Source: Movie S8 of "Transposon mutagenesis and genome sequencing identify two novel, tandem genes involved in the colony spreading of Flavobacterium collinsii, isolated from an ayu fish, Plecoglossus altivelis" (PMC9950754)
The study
The authors study gliding motility and colony spreading in Flavobacterium collinsii, isolated from a diseased ayu fish. They use transposon mutants in two neighbouring genes predicted to act in polysaccharide export and lipopolysaccharide synthesis, and deletions of the matching genes in the related, genetically tractable F. johnsoniae.

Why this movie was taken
It shows F. johnsoniae lacking Fjoh_0352 (predicted lipopolysaccharide biosynthesis protein) at the edge of a colony on agar under a cover glass. Companion movies show the parent strain CJ1827 and the Fjoh_0353 deletion. Cells express GFP (green); the exact GFP plasmid used for this movie is not clearly stated. Single panel, confocal fluorescence, 100× objective, one image every 3 s for about 10 min; printed clock in min:s, 00:00 to 09:57. Scale bar 20 µm.

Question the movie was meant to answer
How do cells lacking Fjoh_0352 behave at the colony edge, individually and in relation to their neighbours?

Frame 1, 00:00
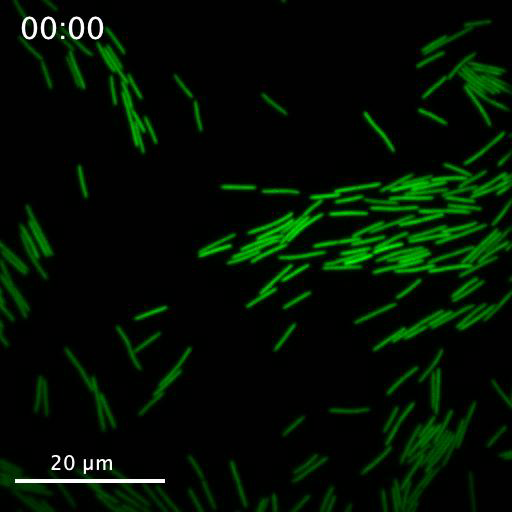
Each rod is a single *Flavobacterium johnsoniae* cell, roughly 4–6 µm long and filled with GFP, which reports cell position and shape but not the gliding machinery itself. Work on this species shows that cells glide without flagella or pili: GldL/GldM motors, powered by the proton motive force, drive adhesins such as SprB along a helical track on the outer membrane. The type IX secretion system delivers those adhesins to the surface. When an adhesin holds the agar or glass, the cell body advances along its long axis.

This strain lacks Fjoh_0352, predicted to act in lipopolysaccharide synthesis, so its outer surface may be altered. The movie tests whether such cells can still glide, and whether they still move together as a spreading colony front, two abilities that need not fail together.

At the start, the mutants can still lie side by side: a broad stream of roughly parallel cells tapers into open agar, with smaller rafts and fans around it. Many other cells lie singly or in pairs, at differing angles, and gaps separate the groups. Alignment could come from active gliding, from growth and division, or simply from rods packing together, so one frame cannot establish motility or lasting cohesion.

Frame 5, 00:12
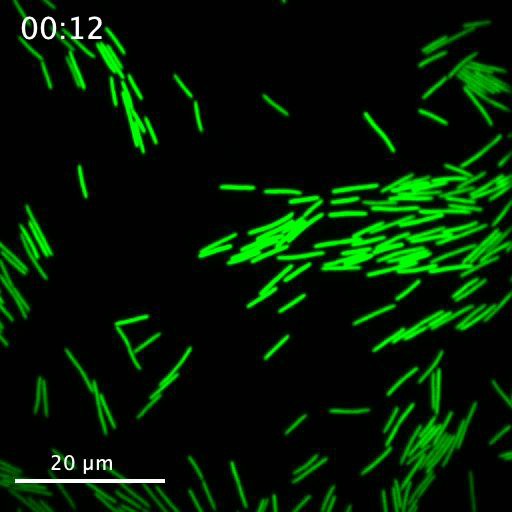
Individual mutant cells are gliding. A rod at the upper edge of the stream slides forward along its long axis by nearly 3 µm in 12 s, about 0.24 µm/s, and leaves a gap behind it. A lone cell below the stream advances almost 2 µm and turns slightly. Another covers about 2.5 µm, then slows as its leading pole meets a neighbour's tip. Growth is far too slow for this, and nearby cells stay put or shift in other directions, so drift cannot explain it. Losing Fjoh_0352 therefore does not abolish movement, and these cells probably still display working surface adhesins.

Most cells barely move, however, and the aligned stream does not advance as a unit. The moving cells act singly rather than drawing their neighbours along, which hints at weak coordination, though 12 s is too short to settle it. The uniform dimming and brightening reflects focus or illumination, not GFP expression.

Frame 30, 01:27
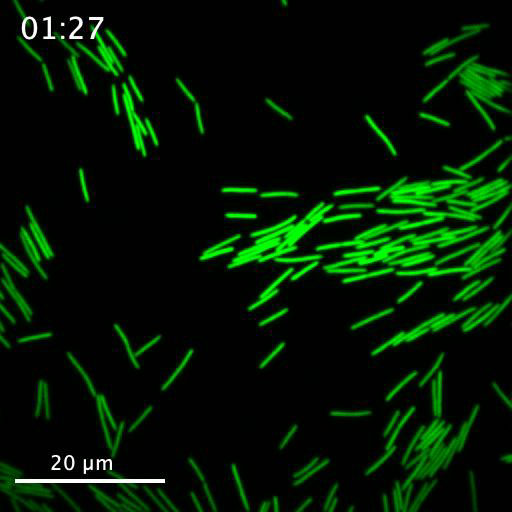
Mutant cells keep gliding, but they leave their neighbours instead of carrying them along. A rod that touched the end of a bent pair in open agar pulls away and travels about 13 µm in 75 s along its long axis, crossing bare agar alone at roughly 0.17 µm/s. Another slips out of the upper edge of the stream and moves about 9 µm outward along the stream's flank, still short of its tip, and no neighbour follows. A short end-to-end chain also breaks up: two members slide off in sequence while the third stays, and the leading one halts against the tip of a nearby pair.

Such long, directed runs strengthen the case that the gliding machinery works without Fjoh_0352. The stream's tip gains no ground, although its cells shuffle lengthwise and close small gaps. Contact and alignment therefore do not bind these cells into a moving group. An altered surface polysaccharide could weaken cell-to-cell association, but that is a guess; comparison with the parent strain is needed.

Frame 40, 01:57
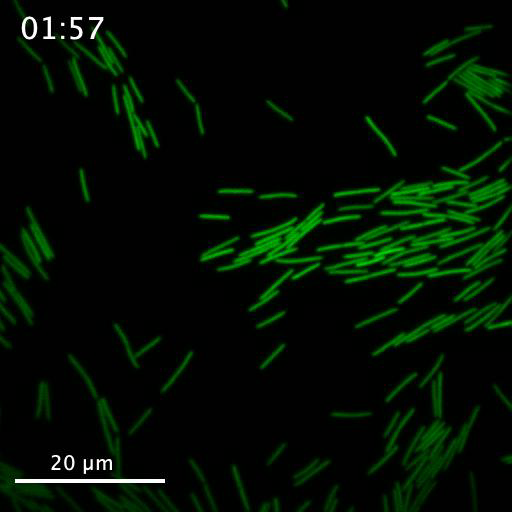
Movement stays sparse, and it now looks intermittent as well as individual. A rod flanking the stream's tip holds still for about 9 s, surges outward by nearly 2 µm within the next 6 s, then creeps on until it lies level with the tip, about 3.5 µm from where it began. No neighbour follows it. The rod already crossing bare agar runs on at up to 0.3 µm/s, brushes past the end of another raft without pausing long, and leaves the view by 01:51. In open agar another lone cell glides about 3 µm along its axis, while in the bent cluster one mutant slides about 2–3 µm past the cells it was touching and swings toward their orientation.

In the stream's front raft, cells slip lengthwise past one another by 1 µm or so, and one lower member protrudes farther, but the tip itself does not advance. Start-and-stop motion would fit adhesins that only intermittently gain useful grip, or motors working against local drag; GFP cannot separate these. Side-by-side slippage supports weak coupling between neighbours. The strong brightening and fading affects all cells and is not biological.

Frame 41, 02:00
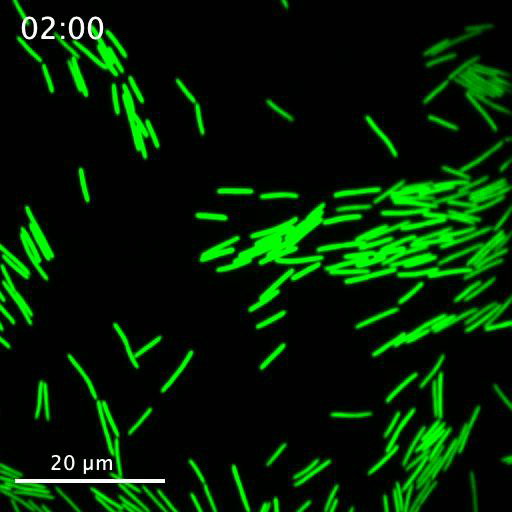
One mutant keeps gliding while its neighbours stay almost still. The rod flanking the stream's tip slides about 0.4 µm farther along its long axis in 3 s, roughly 0.13 µm/s, so its leading pole now lies just beyond the tip it had drawn level with. The stream's front raft and the rods behind this cell hold their places, so its advance again recruits no one. Its surge and the creep that followed now look like one continuing run at varying speed, probably because its adhesins keep some hold on the substrate.

Elsewhere, any displacements are too small to count as clear gliding. Three seconds of stillness cannot show that a cell is non-motile, since the movement seen so far is intermittent. The sharp rise in GFP signal is too fast for new protein to be made and mature; it reflects focus or illumination and makes packed cells look more merged than they are.

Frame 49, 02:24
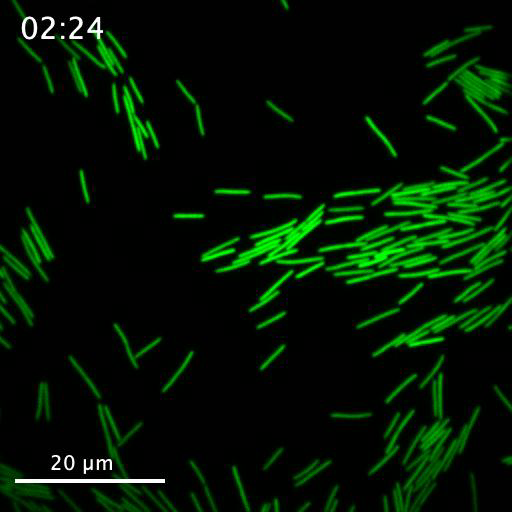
Gliding in this mutant can be much faster than the runs seen so far, yet it still carries no neighbours along. One cell barely moves for about 6 s, then slides roughly 10 µm in 18 s, near 0.57 µm/s, along the lower flank of the raft below the main stream. The raft cells beside it hold their positions. Some motors can therefore drive sustained, rapid movement without Fjoh_0352, and the low overall activity probably reflects when cells start moving or gain grip rather than a uniform limit on speed.

The rod flanking the stream's tip continues about 3 µm farther at roughly 0.13 µm/s and is now alone ahead of it. The two end-to-end rods behind it separate slightly, in opposite directions. In open agar, another cell glides 2 µm, meets the side of a chain and stops there. Contact can thus halt a mutant, but the stream's tip still does not advance.

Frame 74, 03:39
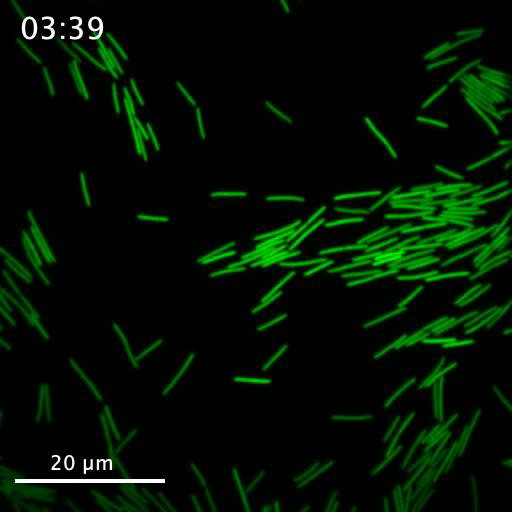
The fast mutant cell leaves its raft and keeps gliding alone, so its propulsion does not depend on neighbours. It slides off the raft's lower flank, clears the raft's leading end by 02:48, then crosses bare agar on a gently curving path. It covers about 24 µm in 75 s at a fairly steady 0.3 µm/s, slower than its initial burst but sustained, and the raft stays behind.

Further cells now use the same flank. One enters around 03:00 and slides about 7 µm along it in 39 s, with a second close behind. A third takes a path just below, and ends against a stationary pair. The raft edge, or material left on the agar, may guide them, but they arrive one by one and the raft does not move with them.

The rod ahead of the stream's tip advances nearly 5 µm, slowing and almost stopping after 03:15 with no cell in its way. Contact is therefore not the only cause of stalling; lost adhesin grip is one possibility. The stream's tip still barely advances.

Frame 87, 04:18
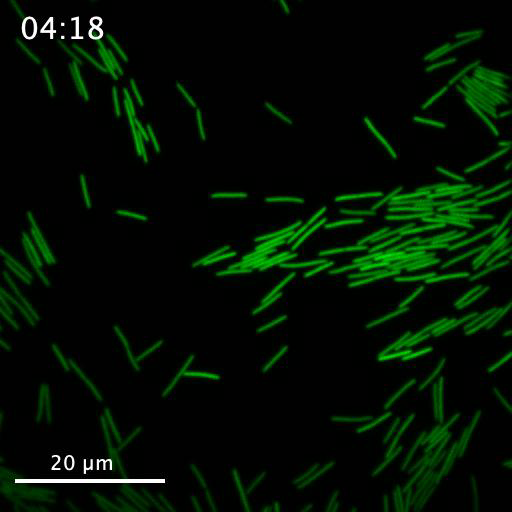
Gliding mutants now repeatedly end their runs against other cells. The fast cell slows from about 0.3 to 0.17 µm/s while still on bare agar, covers nearly 7 µm, and reaches the side of a lone rod. Another slips out of a crossed cluster, glides about 11 µm at roughly 0.28 µm/s, and meets the end of a stationary rod. A third slides out of a raft on the far side of the open agar, creeps nearly 5 µm (0.13 µm/s) and stops pole to pole with a bent chain. All three leave their former neighbours behind, and these contacts are too recent to show whether the cells will stick or move on.

The stalled rod ahead of the stream resumes by about 03:50 and then moves steadily at 0.07–0.09 µm/s, gaining nearly 3 µm. Its stall was therefore reversible, as expected if adhesin grip is lost and regained.

Two cells slide about 5 µm along the lower raft's flank at matching speeds, turning toward its alignment. This is the nearest thing yet to joint movement, but may simply reflect a shared path, since the raft stays put. In the stream's front raft, one tip cell edges outward while another slips back, so individual activity still yields little net advance.

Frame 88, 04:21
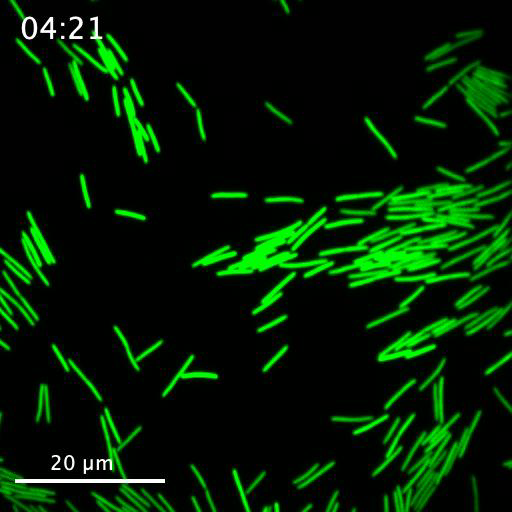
Most mutant cells hold their places over these 3 s, while a few continue to glide on their own. The two cells that slid along the lower raft's flank at matching speeds no longer move together: the leading one stays, and its partner slips about 0.6 µm toward the raft's rear, near 0.2 µm/s. This favours a shared path over true coupling, since a bound pair should shift as one. A rod near the lower cell group also advances about 0.5 µm along its axis, slipping past the end of its neighbour, which does not follow.

The fast cell remains against the lone rod with barely any displacement, so contact has not yet released it. The rod ahead of the stream is still, and the stream's tip gains no ground, though 3 s cannot separate a pause from a stall. The field-wide GFP brightening reflects imaging, not expression.

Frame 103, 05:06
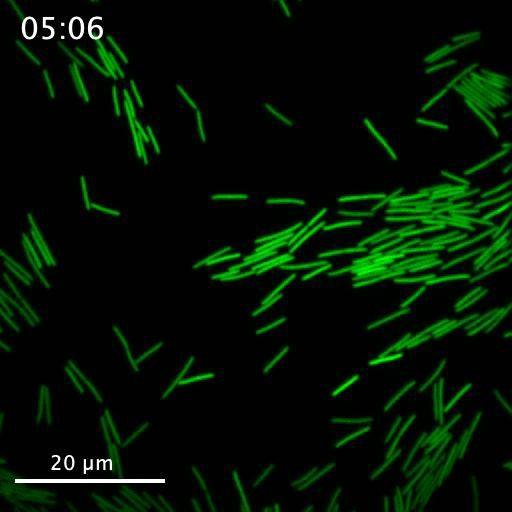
The mutants still use existing cells as paths or stopping points without forming a lasting group. On the lower raft's flank, the two formerly paced cells come side by side by 04:30. One, probably the cell that had slipped rearward, then passes the other and leaves, covering about 7 µm in 30 s (0.24 µm/s) before slowing on bare agar. Its partner creeps only 1–1.5 µm past the raft's end. This argues further against true coupling.

Contact stops some cells. A newcomer glides about 7 µm to the upright pair, ends its run there by about 04:51 and then pivots toward the pair's alignment, while a slow lone rod (0.08 µm/s) reaches another's pole. Yet contact is not a fixed bond: the fast cell's leading pole slips about 1 µm along its neighbour as its body pivots, another rod slides from end-to-end to side-by-side, and two small cells back off their contacts. Weak adhesion or steric blocking with adhesin-driven reversals would both fit. The stream's tip gains under 1 µm.

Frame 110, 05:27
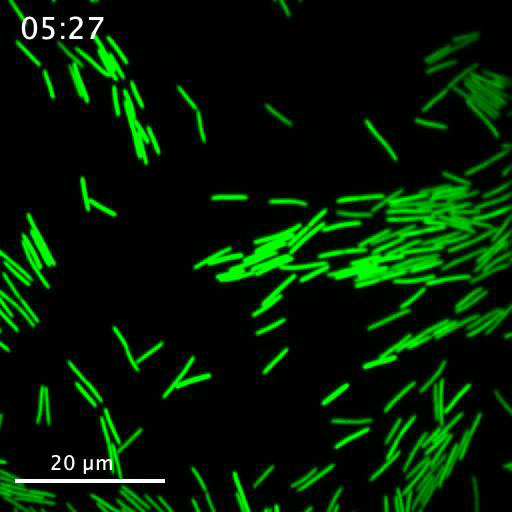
The mutants stay capable of gliding, but most movement now drops to a slow creep. The rod that left the lower raft advances only about 1.8 µm in 21 s (0.09 µm/s, down from 0.24) with no cell ahead of it. Its former partner creeps about 0.9 µm farther past the raft's end; the raft cells stay behind. Slowing on bare agar fits weakening adhesin grip or greater local drag better than steric blocking.

In the open agar, the shorter member of a parallel pair slides about 2.5 µm along its longer neighbour, which holds its place. Side-by-side contact therefore permits slip rather than coupling the two. Another lone rod glides about 1 µm until its leading pole meets a stationary chain, too recently to judge whether it will stick.

At the stream's front, a lower cell slips back by about 0.7 µm while those around it hold, so the edge gains nothing. The strong field-wide GFP brightening is an imaging effect that merges packed cells.

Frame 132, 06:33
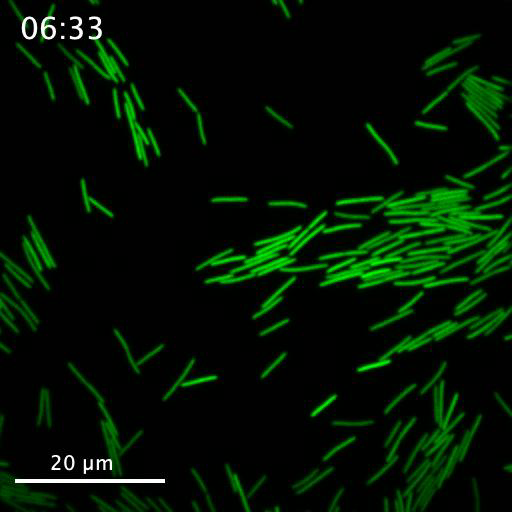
The mutants move in short bursts that stay cell-specific, and bare-agar stalls again prove reversible. The rod that left the lower raft nearly stops from 05:48 to 06:12, then resumes at about 0.08 µm/s, gaining 1–2 µm. A rod just below it does the reverse, sliding nearly 2 µm between 05:48 and 06:00 (0.15 µm/s), then holding still. Such unsynchronised timing points to each cell's own adhesin grip or motor drive rather than a shared signal, though GFP cannot show either.

Within the stream, neighbours move in opposite directions. One rod slides 3–4 µm backward into the main body while a lower one edges out by about 1 µm. In the front raft a lower cell extends about 1.7 µm, but the foremost tip does not advance, and the rod ahead remains stalled.

In open agar, the shorter paired cell probably slips about 4 µm past its partner into the adjoining chain. Cells thus exchange neighbours without moving as a group.

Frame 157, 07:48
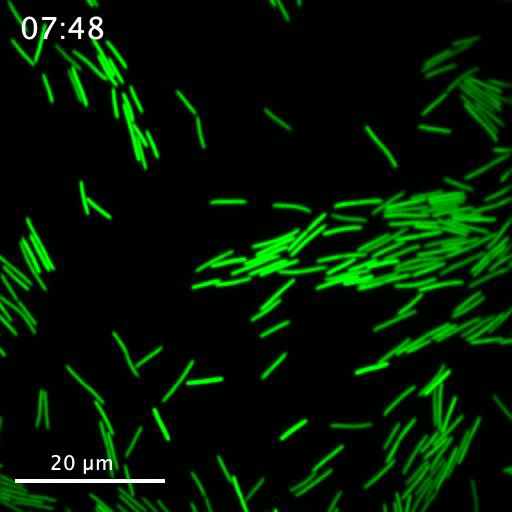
Mutant cells keep changing neighbours one at a time, and contact again proves reversible. The fast cell, which had stayed against the side of a lone rod since about 04:18, backs off by roughly 1 µm, mostly before 07:00, leaving that rod in place. A newcomer does the opposite. By 07:24 it is gliding over bare agar, and it covers about 7 µm in 24 s (0.28 µm/s) before turning to lie beside a rod above the upright cluster. Cells can therefore still align on contact, but this does not set the group moving.

Another cell emerges from the group at the lower margin by 06:45, slides along a stationary rod there, passes its end around 07:21 and continues alone into the open agar. It travels about 10 µm between 07:00 and 07:48, near 0.2 µm/s, again using a neighbour as a path without taking it along.

The rod that left the lower raft creeps about 1.5–2 µm, nearly stops from 06:57 to 07:24, then moves about 3 µm in the last 12 s (0.25 µm/s). Intermittent adhesin grip would fit this pattern, but so would varying motor drive.

The stream's lower tip cell slides outward about 1.5 µm and becomes its foremost member; the rest of the front raft does not follow.

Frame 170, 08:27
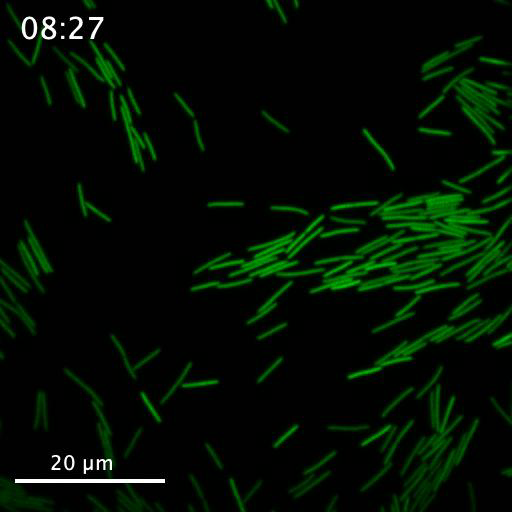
Gliding remains strong in a few mutants, and other cells again steer or stop them without joining them. The newcomer that had just lined up beside a rod above the upright cluster does not stay. It slides about 10 µm in 39 s (0.26 µm/s) along its long axis, slips past several stationary rods and reaches another small group, so that alignment was a brief passing contact.

A different cell slides roughly 12 µm down the lower raft's flank. It covers about 0.6 µm/s early on, slows to about 0.35, then nearly stops by 08:21 just behind the raft's leading rod. Its approach does not push the raft forward, which fits guidance and perhaps steric blocking rather than coupling.

In open agar, one member of an end-to-end pair pulls away by about 2 µm, leaving its partner, and a lone rod glides nearly 3 µm. The rod that left the lower raft slows again to under 1 µm, another short burst ending without contact. The stream's tip gains nothing.

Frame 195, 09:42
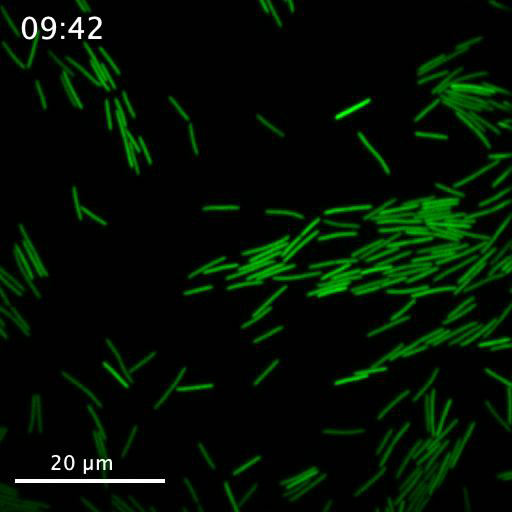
Mutants are still making long runs late in the movie, and these again rearrange contacts one cell at a time. A rod near the edge of the view at 08:27 slides about 9 µm in 24 s (0.39 µm/s), turning to follow a small raft beside the fan above the stream. It passes the raft's end by 08:51 and glides about 11 µm farther over bare agar by 09:42, at 0.15–0.3 µm/s (displacements exclude the shared drift of the field), while the raft stays. As on the lower raft's flank, stationary cells appear to serve as a path.

The rod that left the lower raft resumes yet again, gaining about 6 µm on bare agar (mean 0.08 µm/s). Other runs end in alignment. The rod that had reached a small group, probably the earlier newcomer, glides about 11 µm farther and settles among a parallel pair. A lone rod slides about 6 µm until it lies beside the longer arm of a V-shaped pair, which holds still. Gliding can thus build small bundles, though their stability is untested.

The cell stalled behind the lower raft's leader resumes after 09:06 and slides alongside it while the leader creeps about 1 µm. At the stream's front, the cell behind the lower tip rod retreats about 2 µm, opening a gap, with almost no net advance.

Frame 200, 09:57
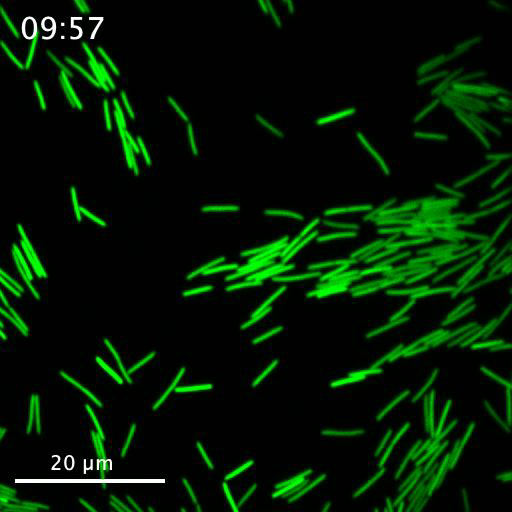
Mutant cells are still gliding singly as the movie ends. The rod that passed along the small raft beside the fan covers another 2 µm alone on bare agar, holding about 0.15 µm/s while turning slightly. The rod that left the lower raft minutes ago advances about 1 µm until its leading pole meets a neighbour's, its first contact since leaving, and another cell enters the lower raft's flank by nearly 1 µm. At that raft's leading end, two overlapping cells creep outward by about 0.5 µm; the cells behind stay.

Side-by-side contacts still permit slip. The rod beside the V-shaped pair shifts about 1 µm along its axis, leaving the pair in place, and the upper cells of a small bundle slide about 1 µm past their lower partner.

The stream's tip gains nothing. Over ten minutes, cells without Fjoh_0352 kept propulsion but formed no jointly advancing front. An altered surface polysaccharide weakening cell-to-cell coupling remains a guess; the parent strain must show whether this behaviour is specific to the mutant.

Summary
Flavobacterium johnsoniae* glides when motor-driven surface adhesins, delivered by the type IX secretion system, grip a surface (PMC8986121); GFP shows only where the cells are. Without Fjoh_0352, single cells slid along their long axes from the first 12 s, while most barely moved. By 02:24 one cell reached about 0.57 µm/s along the lower raft's flank. It then crossed bare agar alone for about 24 µm and stopped against a lone rod by 04:18. The rod that left the stream stalled, resumed, and by about 05:06 reached another cell, where it stayed. Another left the lower raft around 04:50 and moved in bursts until it met a neighbour's pole at 09:57. Throughout, runs began, slowed and stopped out of step, and cells slipped past neighbours, joined them or left. A late arrival slid along a small raft beside the fan, passed its end around 08:51 and was still gliding alone at 09:57. The stream's tip gained only about 1–2 µm in ten minutes. The lower raft's leading end extended about 4–5 µm as cells slid out singly along its flank.

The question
The movie answers this clearly as a description, but only partly as a statement about the gene. Individually, these mutants can glide, intermittently and sometimes fast (00:12, 02:24, 08:27), although most stay nearly still. In relation to neighbours, they leave without drawing others along (01:27, 04:18, 07:48), slip past cells they touch (05:27, 09:57), and use neighbours as guides or stopping points. Aligned groups exist from 00:00, but none advances as a unit; comparing 00:00 with 09:57 shows this best. In the companion parent movie, packed lobes push outward together, gaining roughly 800 µm² of ground net against about 100 µm² here, and fewer cells lie alone. The Fjoh_0353 deletion also shows scattered single gliders. This supports weaker coordination in the mutant, but each strain is one field at a different place and density, so replicate fields and complementation are needed. Drift of about 3 µm and brightness changes limit small measurements in packed groups.

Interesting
1. Gliding cells are often brighter than stationary neighbours (median about 1.3 times). Movement itself is not the likely cause: the fast cell stayed bright for minutes after stopping, while a rod gliding over bare agar from the start (01:18) was no brighter than resting cells. Most bright cells entered from outside the view, so they may have been bleached less, lie at a different height, or contain more GFP. Fairly sure of the pattern, unsure of the cause. Z-stacks, a bleaching control and a second constitutive reporter would separate these.

2. Successive cells follow the lower raft's flank (03:39, 08:27), whose leading end lengthens through single arrivals, and a late cell follows another raft (08:51). Cell edges, liquid menisci or deposited material could guide them. Fairly sure of the shared path; the guide is a guess. Stain surface polysaccharide, or remove the raft and see whether new cells still follow its track.

3. Contacts last very differently: the rod from the stream stays against its neighbour for nearly five minutes, while others slip by within seconds. This could reflect adhesion, blocking or lost motor drive. In wild-type colonies, electron microscopy shows edge cells in head-to-tail and side-to-side contact, sometimes linked by thin filaments (PMC8269157); whether this mutant lacks such links is unknown. Sure of the difference, not the reason. Track contacts in parent and mutant with labelled SprB, and pull touching cells apart with optical tweezers.

